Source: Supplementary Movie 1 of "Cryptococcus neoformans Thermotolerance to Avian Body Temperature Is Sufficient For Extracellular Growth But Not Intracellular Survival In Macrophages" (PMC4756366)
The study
The authors grow primary macrophages from monocytes in chicken blood, let them take up the yeast Cryptococcus neoformans (strain H99GFP) for 2 h at a 10:1 ratio, wash away free yeast, and follow the cells by time-lapse microscopy. They compare temperatures, including a typical bird body temperature of 42 °C and the lower 37 °C.

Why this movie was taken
It shows yeast inside an avian macrophage kept at 37 °C, as one condition of the temperature comparison. It is phase contrast only, in greyscale, with no fluorescent marker shown, in a single panel. The yeast are the round cells within the macrophage. The methods give phase contrast images every 2 min through a 20× objective, but the interval is not stated for this movie and no clock or scale bar is seen in the two frames checked. Playback is 2 frames per second.

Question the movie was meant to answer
What happens over time to cryptococci inside an avian macrophage at 37 °C, and does their number, size or position change?

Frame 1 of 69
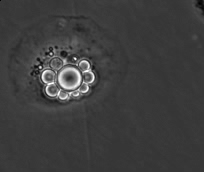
A chicken monocyte-derived macrophage is holding at least one *Cryptococcus neoformans* at 37 °C, packed among bodies that are probably its own vacuoles. Macrophages take up yeast into phagosomes, which normally acidify and fuse with lysosomes to kill and digest them. From work in mammalian macrophages, *Cryptococcus* can survive this, bud inside the phagosome, and sometimes leave by lysis or by non-lytic expulsion (vomocytosis), which spares the host. The movie tests which of these outcomes occurs in a bird cell held below its natural temperature of about 42 °C.

The macrophage is well spread, with a thin, faint lamella around a thicker central region, so it appears attached and intact. The likeliest yeast is the grainy grey sphere with a thin dark outline; in a companion movie an intracellular yeast carrying GFP has this grey, dark-edged look, beside round bodies of similar size that lack bright GFP. Next to it lie one very large smooth body and a ring of seven smaller smooth ones, all with bright rims. In companion movies similar large bodies dent under their neighbours and stay behind when yeasts are expelled, so fluid-filled host vacuoles fit better than walled yeasts, although phase contrast alone cannot exclude arrested yeasts among them. Small dark and bright granules are probably lysosomes and lipid droplets. One frame cannot show growth.

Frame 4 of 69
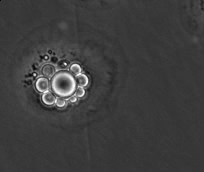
The macrophage is shifting its whole cargo inside a restless margin, so it is alive and its cytoskeleton is active. Its lamella first ruffles beyond the granules. That ruffle then fades, while thin membrane spreads on the opposite side, past the lower smooth bodies. The cargo moves toward that spreading side and also sideways, by about two-thirds of a small ring body's width relative to marks on the dish, fastest in the last step. Actin-driven protrusion with contraction behind it probably drives this, though no actin is labelled.

The large smooth body and its ring keep their order and contacts as the cluster turns roughly ten degrees counterclockwise, and the grainy yeast and granules travel with it. They seem mechanically linked, by tight packing of neighbouring phagosomes and vacuoles or by a shared compartment; the turning does not tell these apart.

The grainy cryptococcus shows no bud, no clear size change and no expulsion. That leaves open whether it is arrested or growing too slowly to detect over so few frames.

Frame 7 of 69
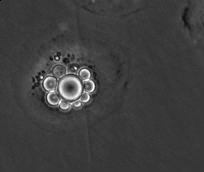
The macrophage reverses the sideways motion and the turn of its cargo, so it is rocking its contents rather than carrying them steadily one way. Relative to the dish, the cluster moves back by about half a small ring body's width, at a fairly even pace, while still edging away from the granules. It turns clockwise, mainly in the last step, when the smooth ring, large body and grainy yeast rotate together by roughly ten degrees and keep their neighbours. Such near-rigid turning supports a mechanically coupled cargo, probably driven by cortical or cytoplasmic flow.

The cell edge is exploring several directions: short-lived ruffles appear first beyond the lower smooth bodies, then at the opposite margin beyond the granules, and a small one follows toward the direction of travel. Adjacent cells, probably macrophages too, also ruffle as they extend into view. Small granules are less tightly tied to the cargo. Some now lie closer to the upper smooth body on the leading side, perhaps through microtubule transport, although focus could contribute.

The grainy cryptococcus shows no bud, enlargement or expulsion, so host motility is not yet accompanied by a detectable fungal change.

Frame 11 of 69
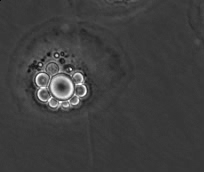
The macrophage is rocking its cargo back sideways while continuing to turn it clockwise, as its edge explores elsewhere. The large body and its smooth ring rotate by roughly ten degrees overall, mainly in the first three steps, then turn back slightly while the sideways travel continues, reaching about four-fifths of a small ring body's width relative to the dish. Members farthest from the grainy yeast turn most, about fifteen degrees, so the packing has some slip. The granules beside the ring outpace it, sweeping around toward the grainy yeast. That is consistent with cytoplasmic flow or motor-driven transport past a crowded cargo.

The thin lamella spreads widely beyond the granules, ruffles briefly, and approaches a neighbouring cell. Dark folds form along their facing margins and then mostly smooth out, probably as actin ruffles collapse after contact or near contact. Because the faint outline broadens rather than shifting steadily with the cargo, some of the motion is probably repositioning inside the cell.

The grainy cryptococcus keeps its size and shows no bud. Even with vigorous host remodelling, there is no expulsion.

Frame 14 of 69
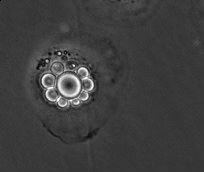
The macrophage is switching its protrusive activity from one side to the other and rocking its cargo back again. The lamella near the neighbouring cell makes a last fold, then fades from view as that neighbour's margin also becomes less distinct. Beyond the lower smooth bodies, a faint lobe then expands into a broad, dark-edged ruffle, mostly in the last step. Local actin assembly probably drives this.

The flank behind the moving cargo draws inward, while the cluster advances past the fixed line on the dish in the last two steps. The far edge does not clearly advance, so rear contraction and repositioning inside the cell probably both contribute. The new ruffle points across this direction and so may be exploratory rather than the leading edge.

The cargo turns about ten degrees counterclockwise, undoing most of the previous turn while keeping its order, so no persistent torque acts on it yet. Granules near the grainy yeast largely follow. The grainy cryptococcus shows no clear growth, bud or expulsion, and the smooth bodies are unchanged.

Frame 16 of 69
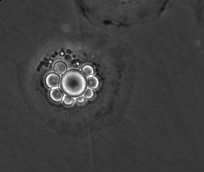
The macrophage is spreading and folding its edge in short pulses rather than holding one front. The ruffle beyond the lower smooth bodies flattens within one step, leaving a smooth, thin margin. At the same time, a sheet with a dark fold extends toward the neighbouring cell. By the next step it has faded, and the neighbour pushes out its own folded margin toward this macrophage. The alternation could reflect signalling on contact or independent ruffling cycles.

The faint outline now widens both ahead of the cargo and behind it. Re-spreading of the flank that had drawn inward suggests its retraction was transient, which weakens the idea that rear contraction drives the movement.

The cargo advances slightly relative to the dish, mostly in the last step. The grainy yeast and the smooth bodies beside the trailing flank shift by roughly five degrees counterclockwise around the large body, while those opposite barely turn, so the packing has some give. The grainy cryptococcus still shows no bud, clear growth or expulsion.

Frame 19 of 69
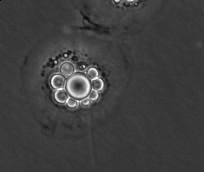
The macrophage is advancing its cargo in a pulse while its edge keeps testing new directions. A thin sheet first spreads beyond the granules, then a pointed, dark-folded ruffle pushes out on the travel side. In that same step the cluster makes most of its advance relative to the dish. The ruffle collapses in the next step while smaller folds appear beyond the lower smooth bodies. This timing partly revives traction from the front as a driver, though the cargo also moves away from the neighbour, so internal repositioning probably contributes.

The neighbour is crawling closer, since its dense, bright centre comes into view. Dark folds converge where the two margins meet, probably ruffling on contact, though which cell owns each fold is unclear.

The grainy yeast and the smooth bodies on the trailing side slide several degrees clockwise around the large body, back toward where they had been, while those on the leading side barely turn. This strengthens the idea of compliant packing. The grainy cryptococcus shows no bud or expulsion, and any growth is too small to be sure of.

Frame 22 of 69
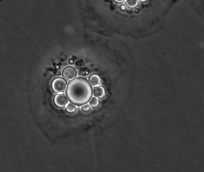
The macrophage is shifting its cargo away from the approaching neighbour while re-spreading on both sides. Relative to fixed marks on the dish, most of the movement comes in the last step, after a folded ruffle opens beyond the lower smooth bodies and spreads into a thin, pointed lamella. That order fits actin-driven protrusion preceding traction. However, another thin sheet reaches back toward the neighbour during the same step, so the cell is not simply retreating.

The neighbour follows in the same direction, and its centre now resolves into bright-rimmed round bodies like the smooth ones here, so they could be vacuoles and do not by themselves show that it is infected. Their contact folds smooth out, then the margins meet again.

The cargo turns about five degrees clockwise with its order kept. The large body looks slightly faceted where its neighbours press on it, which favours a pliable vacuole over a stiff-walled yeast. The grainy cryptococcus may be slightly wider than at the start, but the gain is near the limit of what can be measured, and it shows no bud or expulsion.

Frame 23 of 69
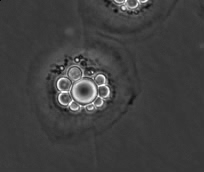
The macrophage is turning its protrusive activity toward the direction of travel and carrying its cargo that way. The pointed lamella beyond the lower smooth bodies rounds off, while the margin ahead of the cluster spreads a little and raises a compact dark fold. The lower trailing flank draws in slightly, although the upper part of that flank stays spread. In this one step the cluster moves nearly half a small ring body's width past unmoved marks on the dish. A fold at the front together with partial withdrawal behind fits actin-driven protrusion with traction, so some true crawling is likely alongside internal repositioning.

The grainy yeast and most granules travel with the cargo, while the lower trailing smooth bodies slip about five degrees around the large body and those ahead barely turn, again showing give in the packing. The neighbour's core hardly moves, so it is not simply pushing this cell along.

The grainy cryptococcus shows no clear change over this single step, and no bud or expulsion.

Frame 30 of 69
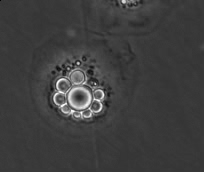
The grainy cryptococcus is slowly enlarging inside the macrophage. By the end of this interval it is about a tenth to a seventh wider than at the start of the movie, while the large smooth body beside it has not changed, so focus alone is an unlikely cause. Growth before any bud is visible fits a live yeast preparing to divide.

The macrophage meanwhile rotates its cargo in pulses while drawing it away from its neighbour. The large body, smooth ring and grainy yeast turn roughly 20 to 25 degrees clockwise. The turn is slow at first, then a burst, a pause and another turn at the end. Displacement past the dish marks totals about two-thirds of a small ring body's width, with its largest steps early and at the end, so pulsed cortical contraction or flow may drive both.

The neighbour reverses its approach and its dense core backs away. Folds still form along the facing margins, so this could be repulsion after contact, though independent wandering also fits. The macrophage's longest ruffle sweeps around the granule side, opposite the cargo's travel, which favours internal repositioning over simple crawling.

The granules bunch into a tighter arc beyond the grainy yeast, some lagging the ring, so they are only loosely coupled to it. No bud or expulsion is visible.

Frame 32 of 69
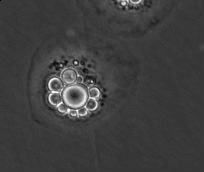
The grainy cryptococcus is probably starting to bud. A dark dot appears at its flank in the first step, then becomes a distinct circle about a third of its width, wedged between it and the large smooth body. A small dark sphere that arises against a yeast that has been enlarging fits a bud better than a host vacuole, since the vacuole-like bodies here have bright rims. No neck is resolved, so a vesicle or a body coming into focus is not excluded. The interval between images is not known, so speed cannot settle it.

The grainy yeast and the smooth body beside it shift five to ten degrees counterclockwise around the large body, while those on the far side barely turn. This opens the gap the new body fills, or the bud helps to push it open. The grainy yeast also gains bright internal texture, probably organelles or vacuoles of a living cell, although focus could contribute.

A tall fold rises on the travel side as the cargo makes most of its advance, then flattens to a smooth margin, supporting actin-driven traction. The neighbour's core returns slightly, weakening contact repulsion. No expulsion occurs.

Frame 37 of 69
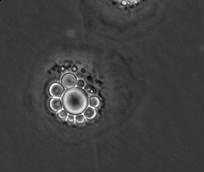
The probable bud beside the grainy cryptococcus is growing, from about a third to about half of its parent's width, mostly over the first four steps. Its outline is now sharp and its interior darker than that of the bright-rimmed smooth bodies, as expected of a small dense yeast rather than a watery vacuole. Smooth enlargement in contact with the parent fits bud growth, although rolling into focus could contribute.

The smooth bodies on the opposite flank slide about twelve degrees around the large body and the lower ones somewhat less, while the grainy yeast and the smooth body beside it hardly move. The growing bud may help push them, or their slippage may give it room. Specks inside the grainy yeast rearrange between frames, which suits organelles or vacuoles in a living cell.

The macrophage throws brief folds around its margin and re-spreads. Its cargo moves away from the retreating neighbour, mainly at the end, by about a third of a small ring body's width. There is no lysis or expulsion.

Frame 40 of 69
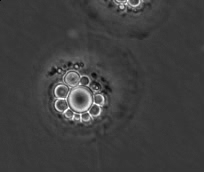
The macrophage has stopped drawing its cargo away from the neighbour. It shifts the whole cluster gently back, by about a third of a small ring body's width relative to the dish marks. The drift is fairly even, with no single dominant ruffle. Folds flicker at several margins and finish below the lower smooth bodies, so internal repositioning probably contributes.

The probable bud keeps enlarging slowly, from about half to nearly six-tenths of the grainy yeast's width, and stays smooth and dark inside. Gradual growth against its parent still favours a bud, with a small contribution from focus possible. The cargo turns slightly counterclockwise: the smooth bodies on the side away from the bud slip five to eight degrees around the large body, while those opposite turn less.

The neighbour crawls back, bringing two bright-rimmed round bodies into view and folding its near margin. They resemble the smooth bodies here, so they do not show whether it carries yeast. Its return further weakens contact repulsion.

No second bud and no expulsion are seen.

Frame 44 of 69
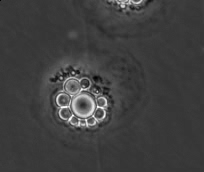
The macrophage resumes drawing its cargo away from the neighbour, reversing the previous drift. It first jitters in place. As the cell's thin margin spreads wider on the side away from the granules, the cluster shifts that way. It then moves directly away from the neighbour in the last step, while the wide margin wrinkles and draws back slightly. Protrusion followed by contraction probably contributes. Across the interval the ring turns six to ten degrees counterclockwise, continuing the slow backward turn.

Growth of the probable daughter has slowed. Now with a bright speck inside, it moves outward from the large body, mainly at the end, while staying against the grainy yeast, as if squeezed from the packing. The speck could be an organelle or storage granule of a yeast, or an effect of focus.

Straight seams between the lower smooth bodies persist, so these compartments may be pliable, although overlapping phase halos could exaggerate the flattening. No second bud is distinct and nothing is expelled.

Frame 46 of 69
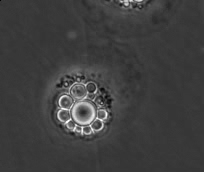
A second bud is probably emerging from the grainy cryptococcus. A faint spot appears under the first daughter in the first step and becomes a small, roughly triangular compartment in the gap between daughter, parent and large body. Its shape is moulded by these neighbours, and a newly opened gap or a vesicle is not excluded. The first daughter keeps its size but moves farther out.

The macrophage is drawing its cargo farther from the neighbour while reversing the slow counterclockwise turn of the preceding frames into one of its faster clockwise turns. Relative to the dish, the large body moves about six-tenths of a small ring body's width, mostly in the first step. All ring members turn roughly 15 degrees around it. Force passing between soft, crowded compartments probably keeps them together, driven by cortical contraction or cytoplasmic flow. The granules sweep around with the ring.

The wide lamella fades and the neighbour's core backs away slightly. No expulsion occurs.

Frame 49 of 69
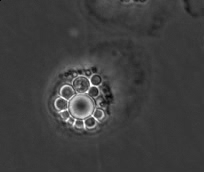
The grainy cryptococcus is probably growing a second bud. The faint triangular compartment beside it expands mostly in the first step, becomes a dark sphere with a sharp edge like the first daughter, and nearly reaches that daughter's size. It has appeared about 14 frames after the first, on the same side of the parent. In *C. neoformans*, daughters are known to form repeatedly at one site (PMC7957021). Buds emerge about every 75 min in rich medium at 30 °C (PMC5137879), so this reading would need images at least about 5 min apart. The first daughter does not shrink.

The ring rotates about 15 degrees clockwise, at a steady five degrees or so per step and with its order kept. The large body drifts back toward the neighbour, while a broad fold rises across the granule-side lamella, then fades. The neighbour also folds its near margin, but its core withdraws.

Specks inside the grainy yeast rearrange again, as expected of a living cell's contents. No lysis or expulsion is visible.

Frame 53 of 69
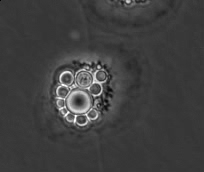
The macrophage is reshuffling its cargo by unequal slip, and the upper smooth body next to the grainy yeast is being displaced from the ring. It loses contact with the large body over the first two steps, and the next smooth body closes in beneath it. Most turning occurs then, finally reaching about 20 to 25 degrees clockwise for many smooth bodies but nearer 14 for the grainy yeast. Crowding ahead of the faster side, where the yeast and its daughters take up room, probably squeezes the smooth body outward.

The second probable daughter enlarges slightly and now exceeds the first, which holds its size. Continued bud growth fits, though brighter late outlines suggest some focus change.

The cargo shifts toward the neighbour while the granule-side fold fades and thin membrane spreads on the opposite side, favouring internal repositioning. A bright yeast-sized sphere appears for one frame beside a distant cell, but the grainy yeast and both daughters remain here, so it was not expelled by this macrophage. No third bud is visible.

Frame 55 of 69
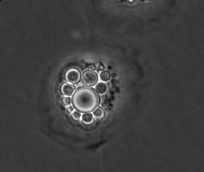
The macrophage has paused the rotation of its cargo and is now carrying it sideways, toward the granules. Relative to the dish, the large body moves about half a small ring body's width, slightly faster in the first step, while the smooth bodies and grainy yeast keep nearly the same angles around it. Turning and translation can therefore run separately, probably because cortical or cytoplasmic forces are briefly balanced around the ring.

A dark-edged margin appears on the granule side during the first step, which fits protrusion helping to draw the cargo that way. In the second step, a broad lamella opens beyond the lower smooth bodies with a straight edge and a compact fold, probably membrane under tension with local actin ruffling. The cargo does not follow it in this interval.

The first daughter slips inward as the cargo closes on it. Neither daughter clearly enlarges, which fits slow growth after an early burst. The displaced smooth body stays off the large body. No new bud or expulsion is visible.

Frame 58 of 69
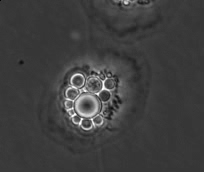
The macrophage restarts the clockwise rotation of its cargo and draws it away from the neighbour. Relative to the dish, the large body first continues slightly toward the granules, then swings toward the lower smooth bodies, covering about half a small ring body's width overall. That later shift follows flattening of the ruffle beyond the lower smooth bodies, so protrusion followed by contraction fits, without proving traction.

Most turning comes in the last step. The smooth bodies move seven to nine degrees around the large body over the interval, the grainy yeast and its two daughters somewhat less. The large body's rim flattens beside its upper neighbours, again suggesting a pliable compartment, although phase halos could exaggerate this.

The neighbour spreads a folded lamella closer as this macrophage raises a fold facing it; neither retreats clearly on approach. Both daughters hold their size and no third bud is visible, so the grainy yeast seems to be between buds. Nothing is expelled.

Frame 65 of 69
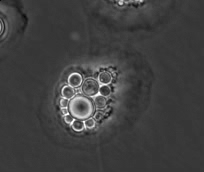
The grainy cryptococcus is probably budding a third time, so the fungus is alive and multiplying at 37 °C. A tiny dark body appears against its outline at frame 60, between the two earlier daughters. By frame 63 it is over half the parent's width, then growth slows. The first daughter is wedged outward and the second slips around the large body. The parent does not shrink.

Three dark bodies have now arisen on the same side of this yeast, roughly 14 to 15 frames apart, as expected of successive daughters from one budding site. No bud neck is resolved, so vacuole swelling is not strictly excluded, but the bright-rimmed smooth bodies, the likelier vacuoles, neither multiply nor grow.

A speckled compartment also becomes clearer beside the lower smooth bodies, of uncertain identity. The macrophage still ruffles and turns the smooth part of its cargo about ten degrees clockwise, without lysis or expulsion. Another cell with a similar large smooth body passes through, jumping between frames, perhaps loosely attached.

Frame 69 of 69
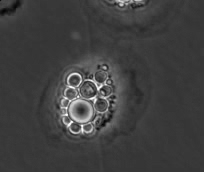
The fungus probably remains alive and growing inside an intact macrophage as the movie ends. The newest presumed daughter widens slightly and develops a dark spot beside a bright patch, while a curved boundary appears inside the grainy parent. These could be yeast vacuoles, which favours living cells over fluid-filled host vacuoles, though focus may contribute. The second presumed daughter also looks a little larger. No bud neck is visible, so budding remains an inference.

The macrophage still rearranges its load. The smooth bodies opposite the presumed daughters slip roughly ten degrees around the large body, while the grainy sphere shifts about five degrees the other way, narrowing the space between them. Two small bright bodies in the granule arc slide around the oldest daughter; they are probably host vesicles, but could be small yeasts. Brief edge folds show continuing actin activity.

Neither lysis nor expulsion occurs. If the budding reading is correct, one yeast has become at least four by 37 °C growth inside a living host.

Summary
A living chicken macrophage holds a tightly packed cargo at 37 °C, including one cryptococcus that grows and probably buds three times. No clock is shown, so times are frame numbers. At frame 1, a large smooth body is ringed by seven smaller smooth bodies and one grainy sphere. The grainy sphere is the yeast: an intracellular yeast carrying GFP has the same grey, dark-edged look in a companion movie. The bright-rimmed smooth bodies are more likely host vacuoles, since they neither bud nor grow, and in companion movies similar large ones dent under pressure and stay behind when yeasts are expelled. Some arrested yeasts among the smaller ones are not excluded.

The grainy yeast widens by about a tenth to a seventh by frame 30, before any bud is seen, while the large smooth body stays the same size. Dark spheres then appear against it at about frames 31, 45 and 60, each enlarging over several frames, then slowing. They are probably successive daughters, pushed aside as the next one forms.

Throughout, the macrophage ruffles and shifts its cargo. It rocks the cargo to and fro at first, then turns it mostly clockwise, fastest around frames 23–30 and 44–53. Actin probably drives this. The cell stays intact to frame 69.

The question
The yeast multiplies: from one to at least four on the budding reading, and the parent also enlarges (compare frames 1, 30, 32, 49, 65 and 69). This supports fungal survival and proliferation in an avian macrophage at 37 °C, which is also how the authors' legend describes the movie. A companion movie of what appears to be the same cell, with matching dish marks and large smooth body, opens with roughly ten or more such spheres, so growth probably continued. No bud neck is resolved and no marker is shown here. Buds emerge about every 75 min in rich medium at 30 °C (PMC5137879), so daughters 14–15 frames apart imply images at least about 5 min apart, not 2 min. The yeasts move with the cargo, but neither lysis nor expulsion from this cell occurs. One cell cannot show a temperature effect.

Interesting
1. All three probable daughters arise on the same side of the grainy yeast at nearly regular spacing. This could mean repeated budding from one site, as known for *Cryptococcus* (PMC7957021), or simply the side where packing yields most. Confidence: moderate. Test: GFP with a cell-wall dye, fine time steps and z-stacks.

2. The cargo turns unevenly and reverses: about ten degrees back and forth in the first 16 frames, a large clockwise turn, a slow return around frames 36–43, then a fast clockwise run. Net, the grainy yeast turns about 60° around the large body, while several smooth bodies turn about 110°. Cytoplasmic flow or cortical contraction could drive slip between soft compartments. Confidence: high for turning, low for mechanism. Test: actin, myosin and microtubule inhibitors, with bead-loaded controls.

3. The large smooth body keeps its size even as the yeasts multiply, and similar round bodies occur in nearby cells. In mouse macrophages, massive vacuoles form after cryptococci are extruded and were not seen in uninfected cells (PMC1988836); here the body is present from the first frame, so it could mark an earlier expulsion, a response to infection, or a vacuole that preceded it. Confidence: low to moderate. Test: fluid-phase dextran, LAMP1 staining, GFP yeast and uninfected controls.

